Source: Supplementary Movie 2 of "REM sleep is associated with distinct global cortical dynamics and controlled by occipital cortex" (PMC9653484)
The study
The authors image calcium activity over the whole dorsal cortex of head-fixed mice trained to sleep under a widefield macroscope, while recording EEG and neck EMG, to ask how cortical activity relates to sleep states.

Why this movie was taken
It is part of the basic description of activity in different states. The mouse is Thy1-GCaMP6s (calcium indicator in cortical pyramidal neurons), imaged through the intact, thinned transparent skull with no stimulus. Left: map of both hemispheres in false colour, probably change in fluorescence (ΔF/F0, possibly z-scored); yellow is presumably higher and blue lower, but no colour bar is visible in the frames seen. Blood vessels are not masked. Right: infrared video of the face and eye. The label on top gives the state (Wake, NREM or REM), which the study scores from EEG and EMG. Acquired at 10 Hz, replayed at four times real time. No clock or scale bar is visible in the frames seen; whether the states are continuous or separate clips is not stated.

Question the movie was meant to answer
How is activity distributed over the dorsal cortex in space and time in each labelled state, and does it differ between states?

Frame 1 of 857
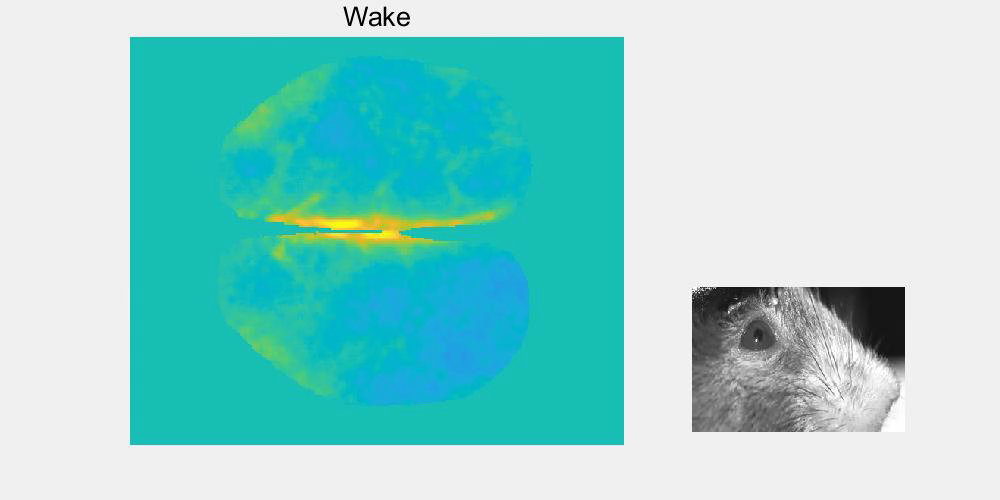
The system is the dorsal cortex of a head-fixed mouse, a sheet of pyramidal neurons spanning motor, somatosensory, visual and midline association areas in both hemispheres. When these cells fire, calcium enters and GCaMP6s brightens, so each point reports the pooled spiking and dendritic and axonal activity of many neurons, smoothed over roughly a second by the slow indicator. Thalamic input and long-range corticocortical and callosal connections coordinate the areas. From other work, acetylcholine, noradrenaline and other arousal signals keep the waking cortex in a desynchronised mode; their withdrawal in NREM favours alternating active and silent periods, while REM combines high cholinergic with low monoaminergic tone. With no stimulus, the recording probes how these internal states reshape ongoing activity.

The animal is now labelled awake, and its open eye with a visible pupil agrees. Most of both hemispheres sits at a low, fairly even level, lowest over a broad part of one hemisphere, so no large cortex-wide event is under way. The strongest signal hugs the midline and extends into short branches. This pattern follows the sagittal sinus and its tributary veins, so it probably includes blood-volume or movement effects and cannot be read simply as activity in medial cortex.

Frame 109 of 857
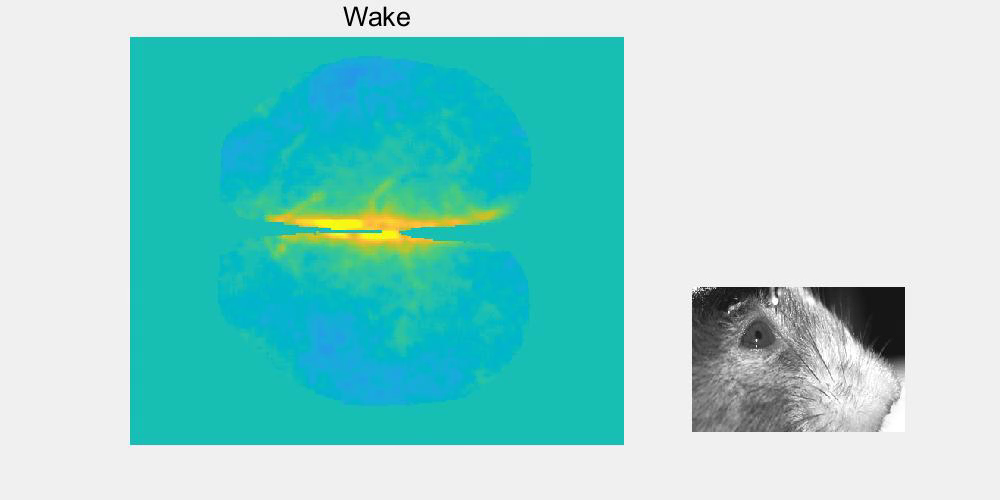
The waking cortex is shifting activity among regional networks rather than holding one pattern. The narrow end of the outline is frontal and the broad end posterior. Between these two frames, lateral frontal cortex flashes as mirror-image foci, then a far-lateral focus appears mainly in one hemisphere. Frontal cortex becomes active twice more, first with lateral areas and about 3 s later with mirror-image frontal and central foci. Posterior, visual cortex stays low throughout. Now these areas have quieted and the signal spreads broadly beside the midline in both hemispheres.

Callosal connections and shared thalamic or arousal input probably produce the symmetry. The snout and whiskers move briefly around 3 s and again at about 5 to 6 s, during or just after the first of the later frontal episodes, so orofacial motor activity is a likely contributor; other patterns arise with the face almost still. The midline band and its branches persist through every pattern, supporting a vascular contribution; the broad medial rise may include real midline-cortex activity, but blood-volume change cannot be excluded.

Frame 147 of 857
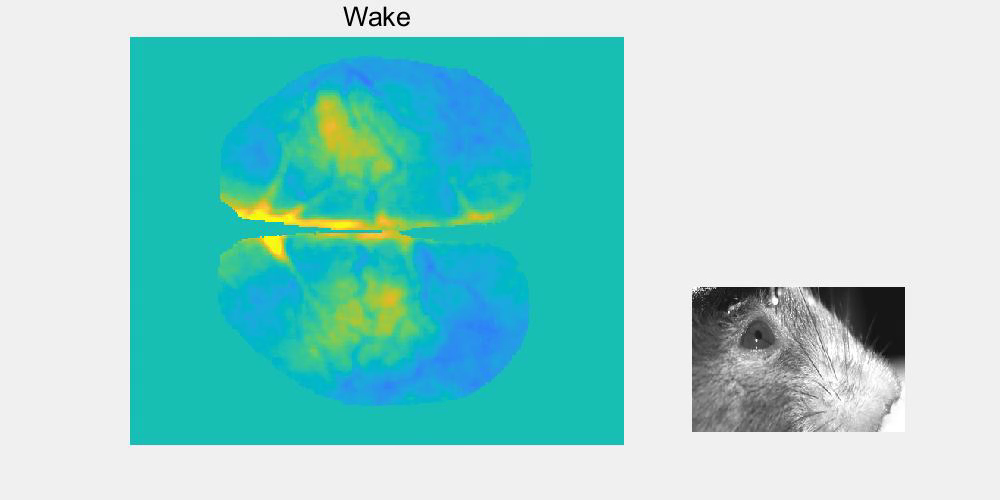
The waking cortex switches from the midline-weighted pattern to regional activity in a central patch in each hemisphere, most likely somatosensory cortex. The first pattern holds, apart from a brief rise at the lateral frontal margins, stronger on one side, that coincides with a small whisker deflection. The broad medial signal then fades as both patches come up. One hemisphere develops a compact, much stronger focus within about half a second, which then spreads medially, while the opposite patch dips and strengthens late. Homologous areas are therefore recruited together but not in lockstep. The whiskers shift slightly as the patches ignite, so whisker-related sensory or motor input may bias one hemisphere, with callosal and shared thalamic input coupling the two.

Frontal and visual cortex stay low or fall further. Because the average over the whole map hardly changes from frame to frame, it was probably subtracted, so this shows lower activity relative to the patches rather than proven silence. Vessel branches also sharpen and the patches become mottled, so blood-volume change or movement probably contributes.

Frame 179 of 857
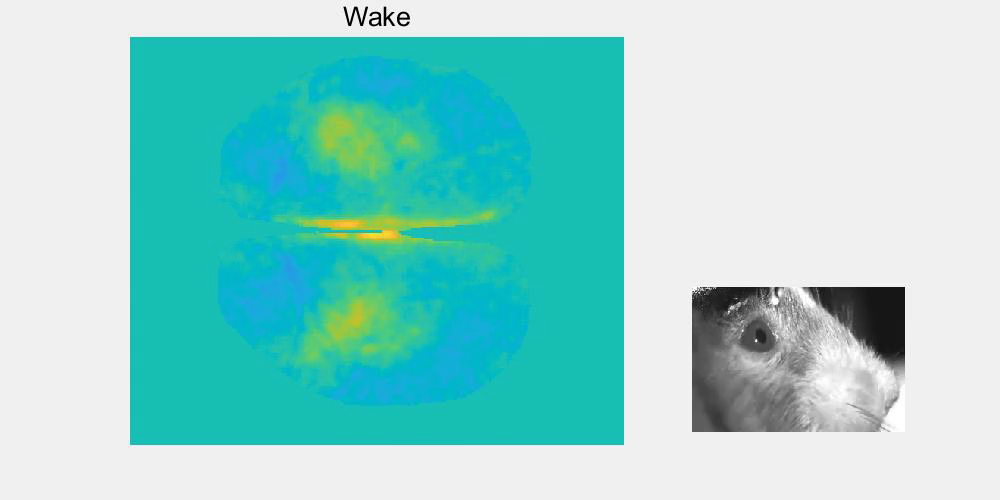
The waking cortex runs through one bout of somatosensory activation as the animal begins to move its face vigorously. The central patches strengthen in both hemispheres: the compact focus on one side peaks first, then the opposite patch brightens and extends laterally. About a second after this interval starts, the snout and whisker pad blur abruptly and keep moving afterward. Both patches then shrink toward their centres and partly recover as near mirror images. Whisking-related sensory feedback and motor-to-somatosensory input could drive the later part. The patches were up some 2.5 s before this strong movement, with only slight whisker shifts near their onset, so vigorous movement did not start them; in mice, cortical activity can precede self-initiated actions by seconds (PMC9671502). The pupil also enlarges, indicating rising arousal.

As the patches weaken, visual cortex and the lateral edges lift, reducing the regional contrast. The sinus branches persist through most of the bout, then fade together with the mottling. That fits movement or a blood-volume shift better than neural activity.

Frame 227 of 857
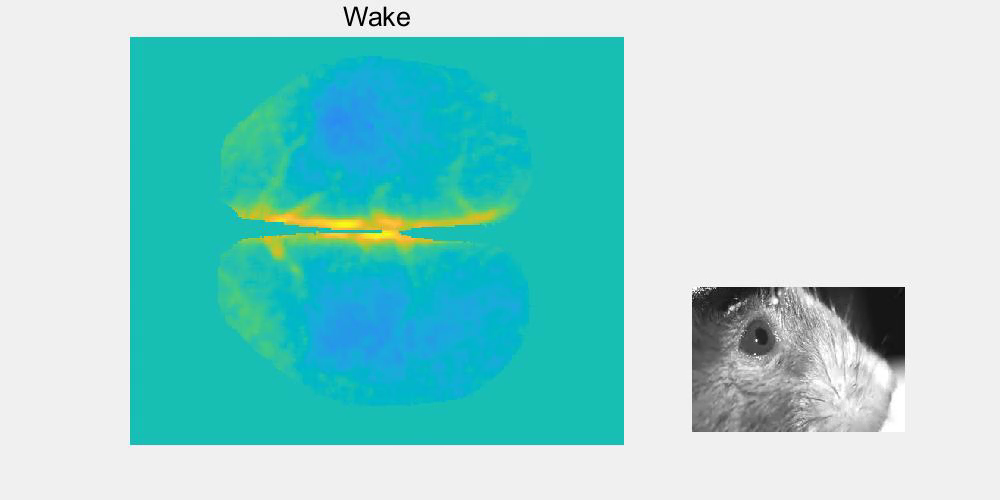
The waking cortex ends its somatosensory bout and moves toward a weak frontal pattern, with the frontal margins now higher than the former patches. The bilateral patches persist at first, tightening and trading strength between sides. The last activity is on one hemisphere only, where it slides to a more anterior and lateral focus before fading. After a fairly even low, both frontal margins rise gradually and the former patch sites become the lowest cortex; visual cortex changes little.

The shared decline suggests common thalamic or callosal drive falling away; the one-sided end shows that local input can still act alone. The snout and whiskers keep moving strongly while the patches collapse, so facial movement does not by itself sustain them. The weak frontal rise during continued snout movement could be motor or premotor activity. The central trough could be reduced spiking, or delayed blood-volume increase absorbing fluorescence after activity.

The sinus branches return, weaken and return again, favouring movement or blood-volume shifts.

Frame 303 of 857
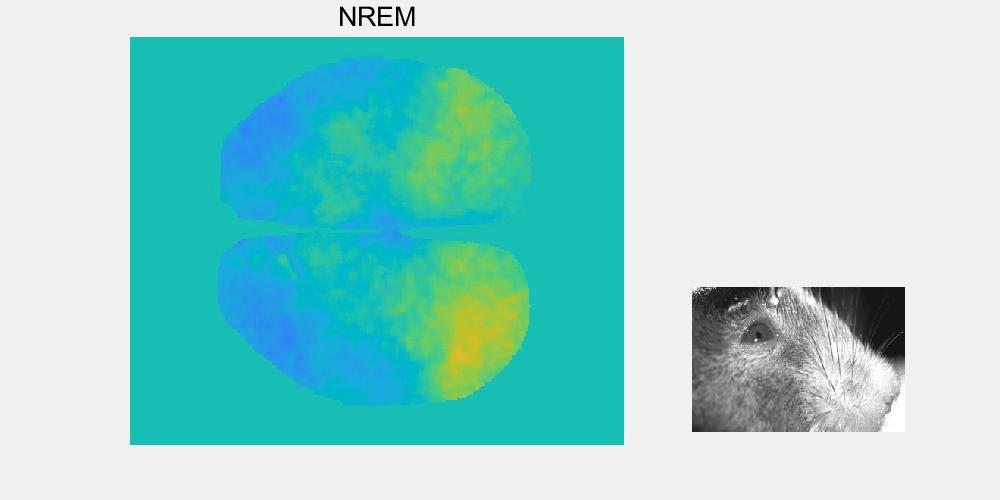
The cortex is now shown in NREM. The change is a splice to another moment rather than falling asleep: in one step the label switches, the midline band drops to or below surrounding cortex, and the eyelid narrows around a much smaller pupil. The small pupil fits low noradrenergic tone and parasympathetic dominance; head-fixed mice keep their eyes open in NREM and REM (PMC7758068).

Before that, the waking cortex kept sampling regional patterns: the former somatosensory patches stayed low, posterior cortex, probably visual with medial parts, rose briefly in both hemispheres while the face was still, then an anterior somatosensory focus lit one hemisphere alone. Snout movement resumed in the last 1.5 s.

In NREM, posterior, probably visual, cortex is active over a wide territory in both hemispheres, with weaker central activity and the frontal end lowest. This could be a regional active period recruited through thalamocortical and callosal loops, but one pattern cannot establish a slow-oscillation rhythm. The sinus reversal supports a vascular contribution to the waking band; cerebral blood volume rises in NREM (PMC7758068), which would absorb more fluorescence.

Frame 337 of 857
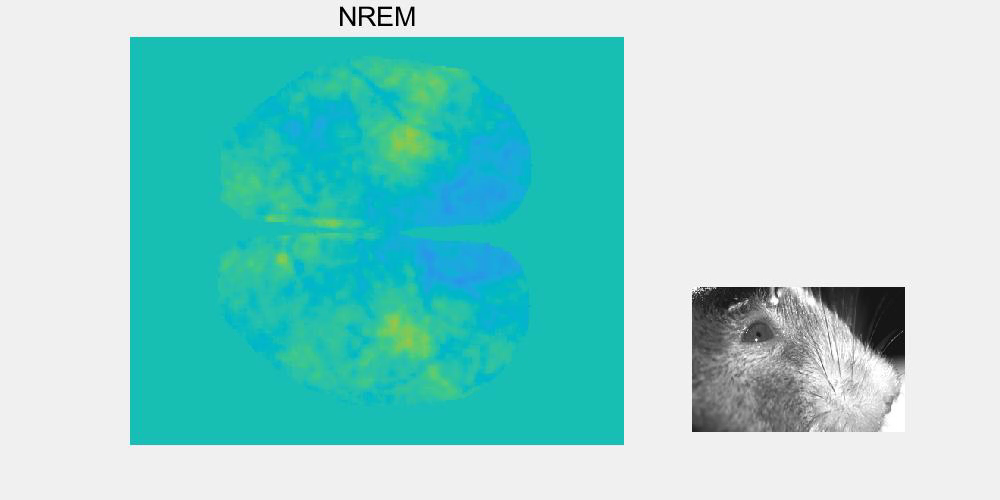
The NREM cortex now passes activity between regions in quick succession, each pattern lasting about half a second to a second, whereas waking somatosensory patches held for several seconds. The posterior activation shrinks to one hemisphere's posterolateral cortex and is replaced by a compact, probably somatosensory focus on that side, with a weak counterpart opposite. Visual areas of both hemispheres then return, with a medial rise in front of them. Activity next spreads along both lateral margins while medial cortex and the sinus drop, and it ends in mirror-image somatosensory foci with retrosplenial cortex low.

With the face still and pupil small, this is probably generated internally: local active periods recruited through thalamocortical and callosal loops. The return of the visual pattern fits slow-oscillation cycling but does not establish a rhythm. No activation covers the whole cortex, but the map average stays almost constant, so it was probably subtracted and a cortex-wide active or silent period would be invisible here.

The midline brightens weakly and then dips with the medial cortex, so its earlier drop was not a fixed NREM level.

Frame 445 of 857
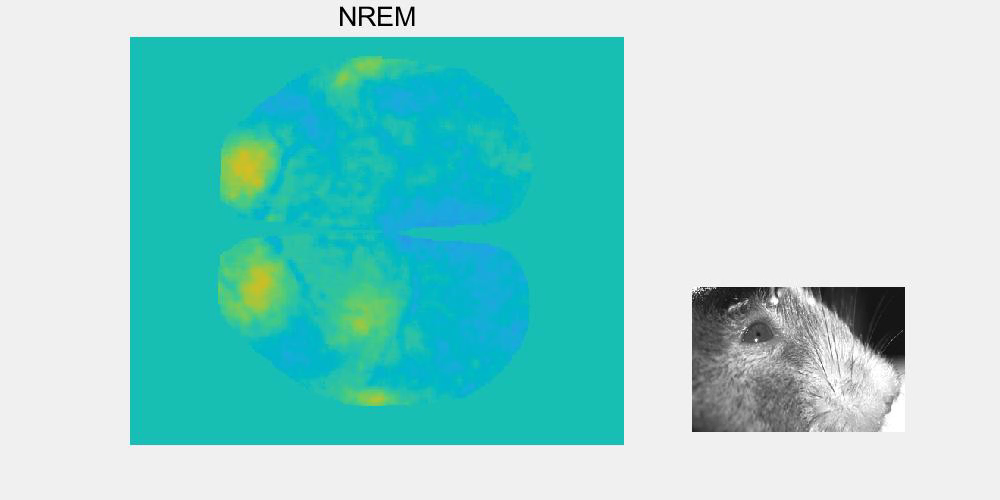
The NREM cortex now recruits frontal as well as sensory areas. Activity first occupies the lateral frontal margins of both hemispheres, probably lateral motor cortex, while posterior cortex is low. After weakening, the margins carry compact mirror-image foci, joined by central, probably somatosensory patches that become strong on both sides. Posterior areas then rise with the midline, and contrast fades. The last second holds the fastest switch: paired retrosplenial foci light up with central and far-lateral patches, and within about 0.6 s they are replaced by paired foci in medial frontal cortex, probably secondary motor, while a central patch remains on one side.

With the pupil small and the face showing no sustained movement, callosal and thalamocortical loops probably coordinate the paired areas, while local excitability lets one side act alone; in mice, thalamic reticular neurons can confine NREM rhythms to single sensory areas (PMC6342525). Repeated sites suggest a limited set of networks, but neither a regular rhythm nor a travelling wave can be traced.

The sinus and its branches brighten strongly, then nearly vanish. Without obvious facial movement, blood-volume change becomes more likely, and a bright midline band is not specific to waking.

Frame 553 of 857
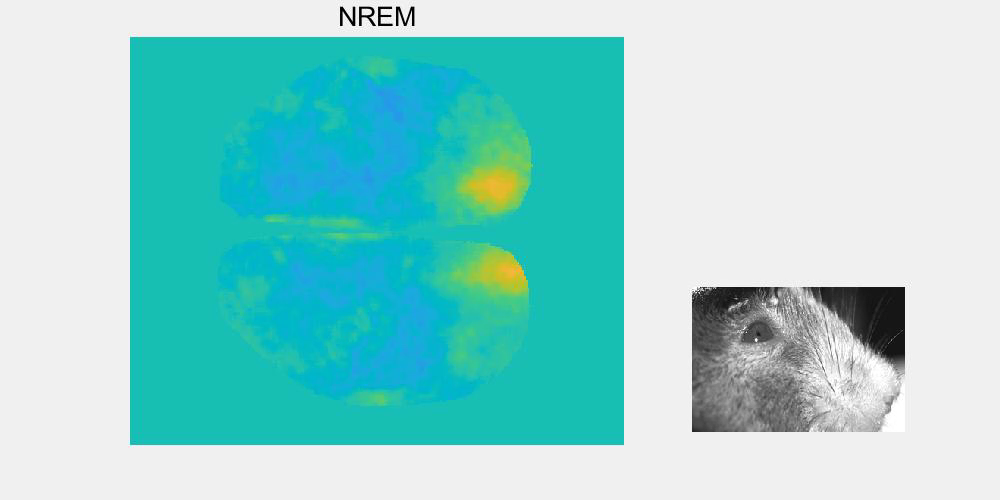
The NREM cortex keeps rotating activity among somatosensory, far-lateral and posterior networks. After the paired frontal foci fade, activity fills broad, probably somatosensory territory on both sides while visual cortex falls to a clear low. Retrosplenial foci flicker on, then far-lateral foci, possibly auditory or secondary somatosensory, appear on both sides and much more strongly on one. Retrosplenial strips flash again along the midline, posterior cortex then rises broadly in both hemispheres as frontal cortex drops, and lateral patches follow. It ends in compact, strong foci in posterior retrosplenial cortex on both sides, with central cortex low.

The face stays still and the pupil small, so internal recruitment remains likely. Thalamocortical and callosal loops could pair the hemispheres; in people, spread of sleep slow waves between hemispheres depends on the corpus callosum (PMC7363462). Local sleep spindles could also contribute, but the EEG is not shown. Opposition between regions may be exaggerated by mean subtraction, and its timing is too irregular to call a rhythm. The midline band stays faint and reappears under several patterns, so it does not track one network and still fits a vascular contribution.

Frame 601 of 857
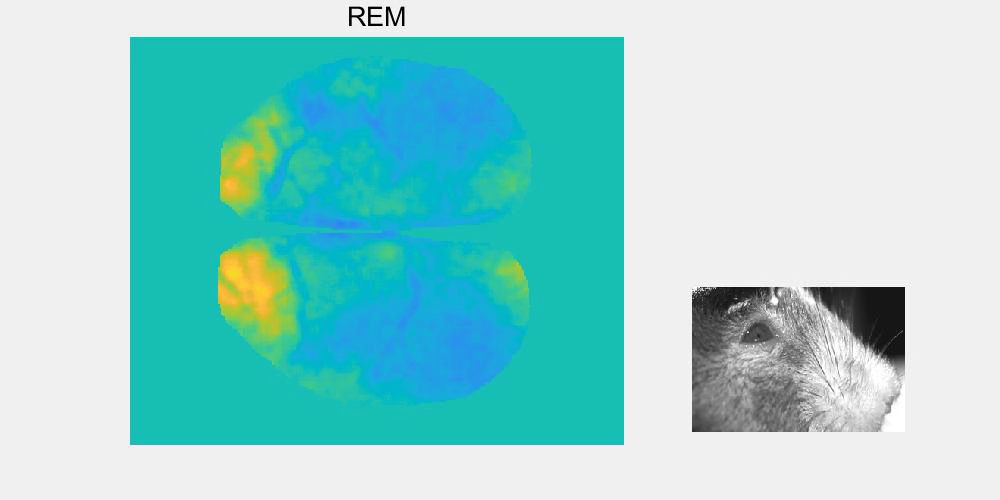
The cortex, now labelled REM, concentrates activity at the two ends of both hemispheres, medial frontal and posterior retrosplenial, while central and lateral, probably somatosensory, cortex stays low. The label, eyelid, corneal reflection and sinus contrast all change in one step, so this is another splice rather than a natural transition.

The frontal foci stay above their surroundings throughout: they weaken, strengthen first in one hemisphere, then peak in the other about 1.5 s later. In between, paired retrosplenial foci flare and fade, with tongues running forward along the midline. Both ends had also lit up in NREM, so the networks are not new, but here they hold for seconds.

High cholinergic tone with thalamic or brainstem drive could sustain such regional activity while the face stays nearly still. In rats, retrosplenial cortex shows one of the largest blood-volume increases during REM (PMC6299136), consistent with strong engagement there.

The sinus and its branches darken gradually, consistent with the large rise in blood volume reported in REM (PMC7758068), which could also exaggerate the low regions.

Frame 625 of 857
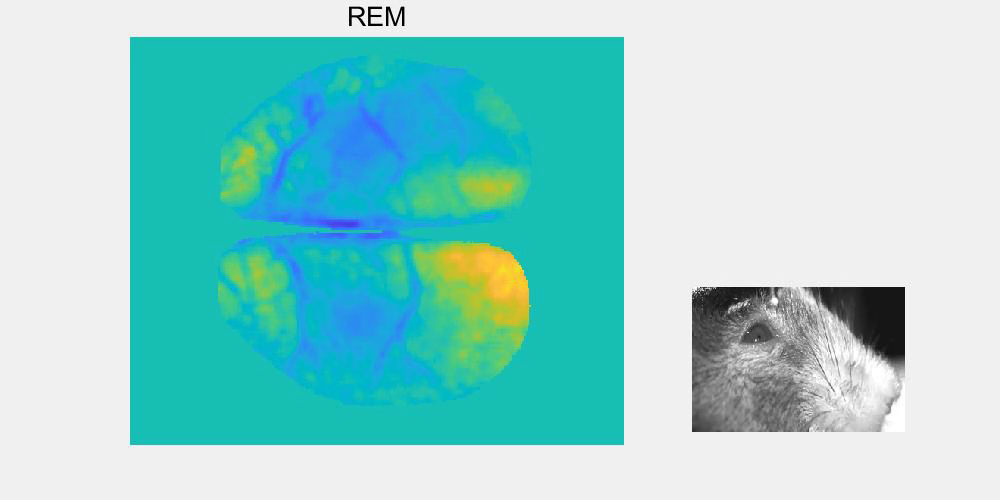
The REM cortex shifts its strongest activity from frontal to posterior cortex, mainly in one hemisphere. The frontal foci fade on both sides without going silent, and contrast flattens. Activity then rises beside the midline on the dominant side and within about a second fills posterior cortex, from the retrosplenial area out to visual cortex that had been among its lowest areas. The opposite hemisphere follows about half a second later with a medial strip that sharpens into a compact focus; its visual cortex lags more. Mirror-image central patches, probably somatosensory, fall meanwhile.

Shared callosal or thalamic drive could recruit retrosplenial cortex bilaterally, while local excitability or one-sided thalamic input carries the spread laterally. The eye is steady and only small snout and whisker shifts occur, so the drive is probably internal, perhaps including phasic brainstem or hippocampal bursts: in rats, hippocampal-retrosplenial interaction peaks during phasic REM (PMC8219679). No EEG is shown to test that.

The veins darken as this develops, so blood volume may deepen the central lows, but it would not readily explain so local a rise.

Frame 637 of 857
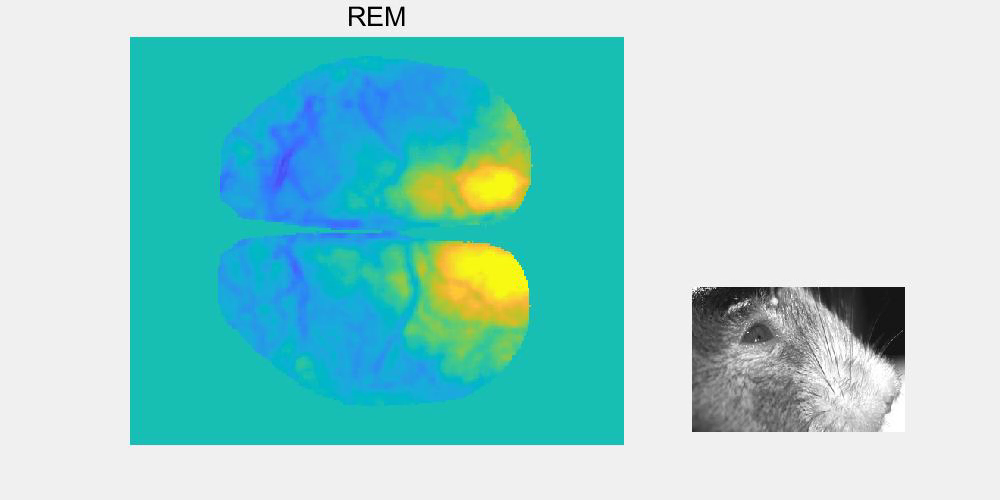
The REM cortex turns a one-sided event into a strong bilateral one centred on retrosplenial cortex. The dominant hemisphere's medial core keeps intensifying while its lateral spread thins, and the opposite hemisphere catches up, still about half a second behind: its focus brightens steadily, a second weaker focus grows farther forward along the midline, and its visual cortex lifts slightly. Callosal exchange or shared thalamic drive probably recruits the lagging side, with recurrent excitation sustaining both cores.

Frontal cortex meanwhile loses its remaining activity on both sides, ending the two-ended REM pattern, although mean subtraction probably exaggerates this fall. The sinus becomes somewhat less dark while the cores grow, so deepening blood volume is unlikely to set the contrast.

The eye is almost unchanged and the snout shifts only slightly at the start; the cores were already active, so twitch feedback cannot have started them.

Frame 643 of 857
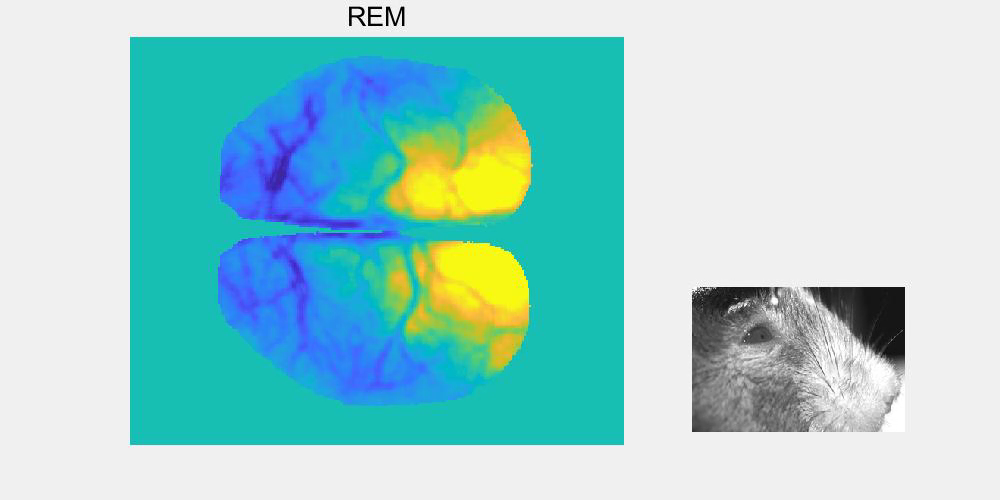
The REM cortex escalates the retrosplenial event into a broad, nearly symmetrical activation of posterior cortex within a few tenths of a second. After a brief hold, the lagging side surges: its second, more anterior retrosplenial focus rises to nearly match the first, and activity spreads out into visual cortex. A separate lateral focus also strengthens on the dominant side.

Just as the hold ends, the eyelid narrows abruptly and the eye shifts, with a slight whisker deflection, and the surge follows within about 0.2 s. This could be a phasic REM event in which brainstem bursts drive the eye and, through thalamus, posterior cortex together, with callosal connections and recurrent excitation widening the response; a brief arousal or chance timing remains possible. The retrosplenial cores were already active, so the movement did not start the event itself.

Thin vessels cross the active field, so some apparently separate patches may be one continuous population. Frontal cortex and its veins drop together as the surge grows, perhaps through mean subtraction or rising blood volume.

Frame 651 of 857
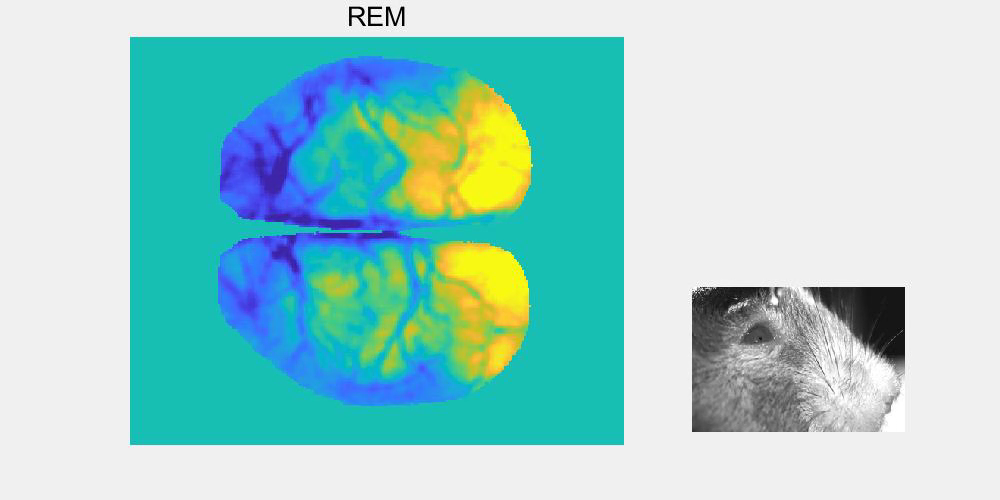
The REM cortex carries the bilateral event beyond posterior cortex into central, probably somatosensory, cortex. The lagging hemisphere first fills its visual cortex, and the dominant side's lateral focus strengthens; map contrast is greatest about 0.4 s into this interval. The balance then shifts: the second retrosplenial focus on the lagging side weakens and the dominant side's edge areas thin, while central cortex rises on both sides, earlier and more on the dominant one.

This order fits forward and lateral recruitment from retrosplenial and visual cortex through corticocortical connections, with thalamic or callosal drive pairing the hemispheres, but delayed shared input could look the same. The whiskers stay nearly still, giving no sign of sensory feedback driving the central rise; the eyelid is recovering from its narrowing.

The retrosplenial cores are at the top of the display range, so any change in their peak is hidden. The central rise is striped alongside vessels, so vascular change or slight movement probably shapes its texture. Frontal cortex stays near its lowest while central cortex rises.

